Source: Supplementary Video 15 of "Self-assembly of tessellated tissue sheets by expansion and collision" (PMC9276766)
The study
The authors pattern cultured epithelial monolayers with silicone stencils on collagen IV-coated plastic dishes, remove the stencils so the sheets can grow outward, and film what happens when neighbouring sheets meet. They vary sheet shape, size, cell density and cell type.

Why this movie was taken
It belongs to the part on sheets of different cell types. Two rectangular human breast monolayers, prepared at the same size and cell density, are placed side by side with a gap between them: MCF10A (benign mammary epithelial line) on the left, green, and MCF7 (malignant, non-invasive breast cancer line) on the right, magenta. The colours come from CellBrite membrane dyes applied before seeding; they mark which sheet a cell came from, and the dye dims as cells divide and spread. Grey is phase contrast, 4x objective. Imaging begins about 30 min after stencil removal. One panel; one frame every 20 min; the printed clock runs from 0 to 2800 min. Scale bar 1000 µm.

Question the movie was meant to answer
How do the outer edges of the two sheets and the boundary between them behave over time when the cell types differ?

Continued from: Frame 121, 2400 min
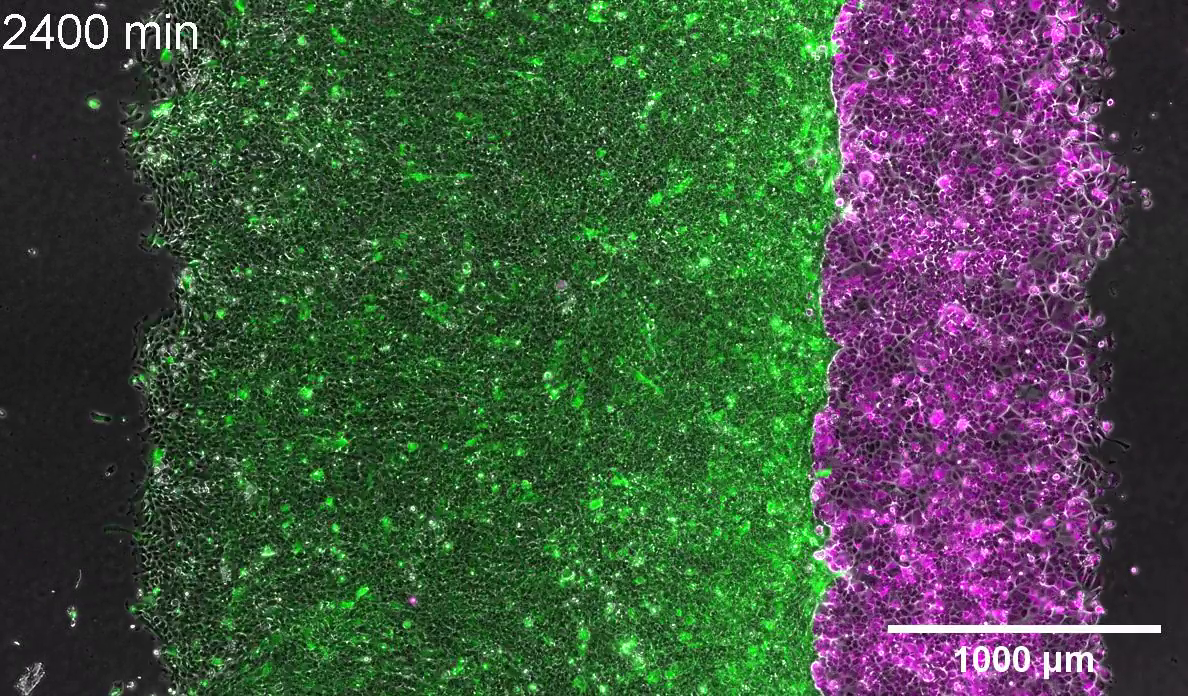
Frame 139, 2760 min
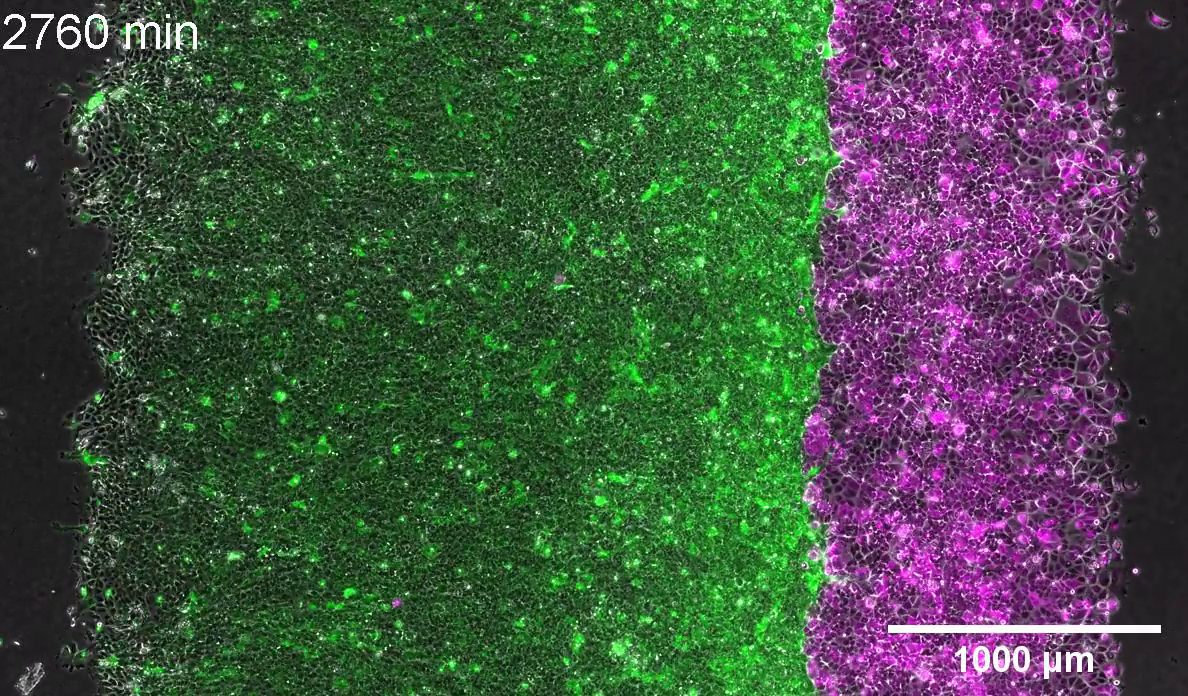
MCF10A is still expanding outward at a steady pace, while MCF7 slowly widens in both directions, so the boundary keeps slipping back toward MCF10A. The open MCF10A edge gained mostly 190-260 µm, near 35 µm/h. Its lagging bay advanced about 260 µm, turning into a broader, shallower dip as elongated cells moved out along it, so the front is still evening out. Within the sheet, the inner part drifts outward slowly and almost uniformly: cells beside the boundary retreated with it by about 20-30 µm, and those farther in by about 15-25 µm. Motion steepens only toward the front, where one speck went about 60 µm and a dye-marked cell closer to the edge about 90 µm. The front's pull may no longer reach the boundary strongly.

The interface moved mostly 20-30 µm, and MCF7's outer rim crept out mostly 15-60 µm, with large, flattened cells filling its recesses. The populations remain unmixed.

MCF10A now spans about 2700 µm, nearly four times its starting width, yet its cells remain small and tightly packed. Division has therefore probably contributed much of the growth. Its dye fades from boundary to front, fitting greater dilution where cells spread and divide freely.

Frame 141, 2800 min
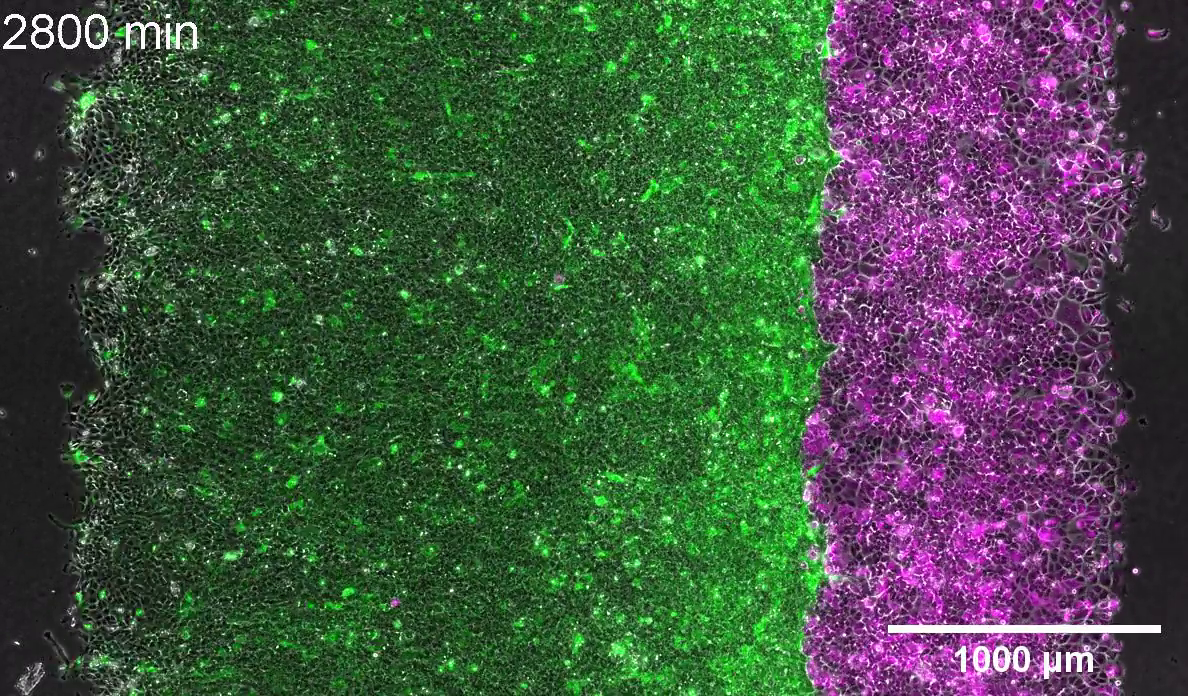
MCF10A is still expanding through its free edge as the recording ends, while the boundary with MCF7 shows no measurable shift over these last 40 min. Most of the open front gained about 20-30 µm, consistent with the earlier rate, whereas a dye-marked cell well behind it moved only about 10 µm. The front is not uniform: cells on the lower flank of the upper bay advanced about 50 µm while its base barely moved, so the bay has become a sharper notch. Smoothing of the front is therefore intermittent, probably because flank cells pull ahead before the base catches up. Lower down, one cell has moved ahead of the front, trailing a thin process.

MCF10A now spans about 2,700 µm, compared with roughly 1,100 µm for MCF7, from similar starting widths. The dye-marked populations still meet at a sharp, lobed interface. Free expansion has thus continued for more than a day after contact, probably because traction and division act locally. The lack of mixing is not peculiar to this pairing, since two MCF10A sheets in the same study also stay separate; each sheet's own cohesion is probably enough.

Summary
Each epithelial sheet expands as its edge cells crawl onto free collagen IV. Cell-cell junctions probably carry that motion inward, and division probably adds cells. The two sheets began alike, each about 700 µm wide across a gap of about 500 µm, but differed within 6 h. MCF10A accelerated from about 20 to 35-40 µm/h per edge by 880 min, with outward motion graded through its interior, while MCF7 gained only tens of µm per edge. MCF10A therefore closed most of the gap, and the sheets met along nearly all of it by about 1040 min. Until about 1320 min MCF10A cells kept streaming toward the contact faster than the boundary moved, so they compacted there. The flow toward MCF7 then stopped beside the boundary, and the standstill spread back by 1680 min. After that the whole MCF10A sheet drifted toward its open side, and the boundary slipped back as MCF7 widened slowly both ways. MCF10A's open edge kept near 35-40 µm/h, with leader-led fingers and bays. By 2800 min MCF10A spanned about 2,700 µm and MCF7 about 1,100 µm, without visible mixing.

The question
The movie answers clearly how edges and boundary move in this pair, but only partly why. Contact halted MCF10A locally, while its open edge kept its speed for more than a day (1080-2800 min). MCF7's outer edge crept only about 250 µm over the whole recording. The boundary formed by 1040 min, moved slightly into MCF7 territory by 1320 min without carrying MCF7's interior along, stalled by 1680 min, then returned mostly 50-100 µm toward MCF10A by 2760 min, staying sharp and lobed (compare 1320, 2400 and 2800 min). The faster sheet thus did not displace the slower one. In the study's matched MCF10A pair the boundary also stays sharp and wanders only a few tens of µm, so non-mixing is not specific to this pairing. Forces, adhesion and division were not measured, and one pair cannot show how variable this is.

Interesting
1. MCF10A dye stays strong in a broad band behind the boundary but fades toward the open front by 2400-2800 min. The matched MCF10A pair shows such a band on both sides of its contact, so collision itself, rather than MCF7, probably causes it. Crowded cells may divide less, or simply be packed more densely; EdU or FUCCI reporters with nuclear counts would separate these.

2. The boundary reverses although MCF10A is faster, wider and more finely packed. Collisions of one cell type shift toward the narrower or less dense sheet [PMC10354467], the opposite of this. MCF10A cells beside the contact turn back toward their open side as the reversal begins, and do so slowly in the matched pair too. Perhaps MCF10A withdraws and MCF7, growing in place, fills the room. I am confident of the reversal, less of the mechanism. Traction and stress microscopy, or blocking division in one sheet, would test it.

3. MCF7's interior cells become smaller and more closely packed after about 1080 min, while its outer rim keeps large, flat cells. As the sheet also widened, its cell number has probably risen, so MCF7 grows largely by filling in. I am fairly sure of the size difference, since it arose long after the early change in phase contrast. Segmented cell areas and mitosis maps, with and without mitomycin C, would test the cause.

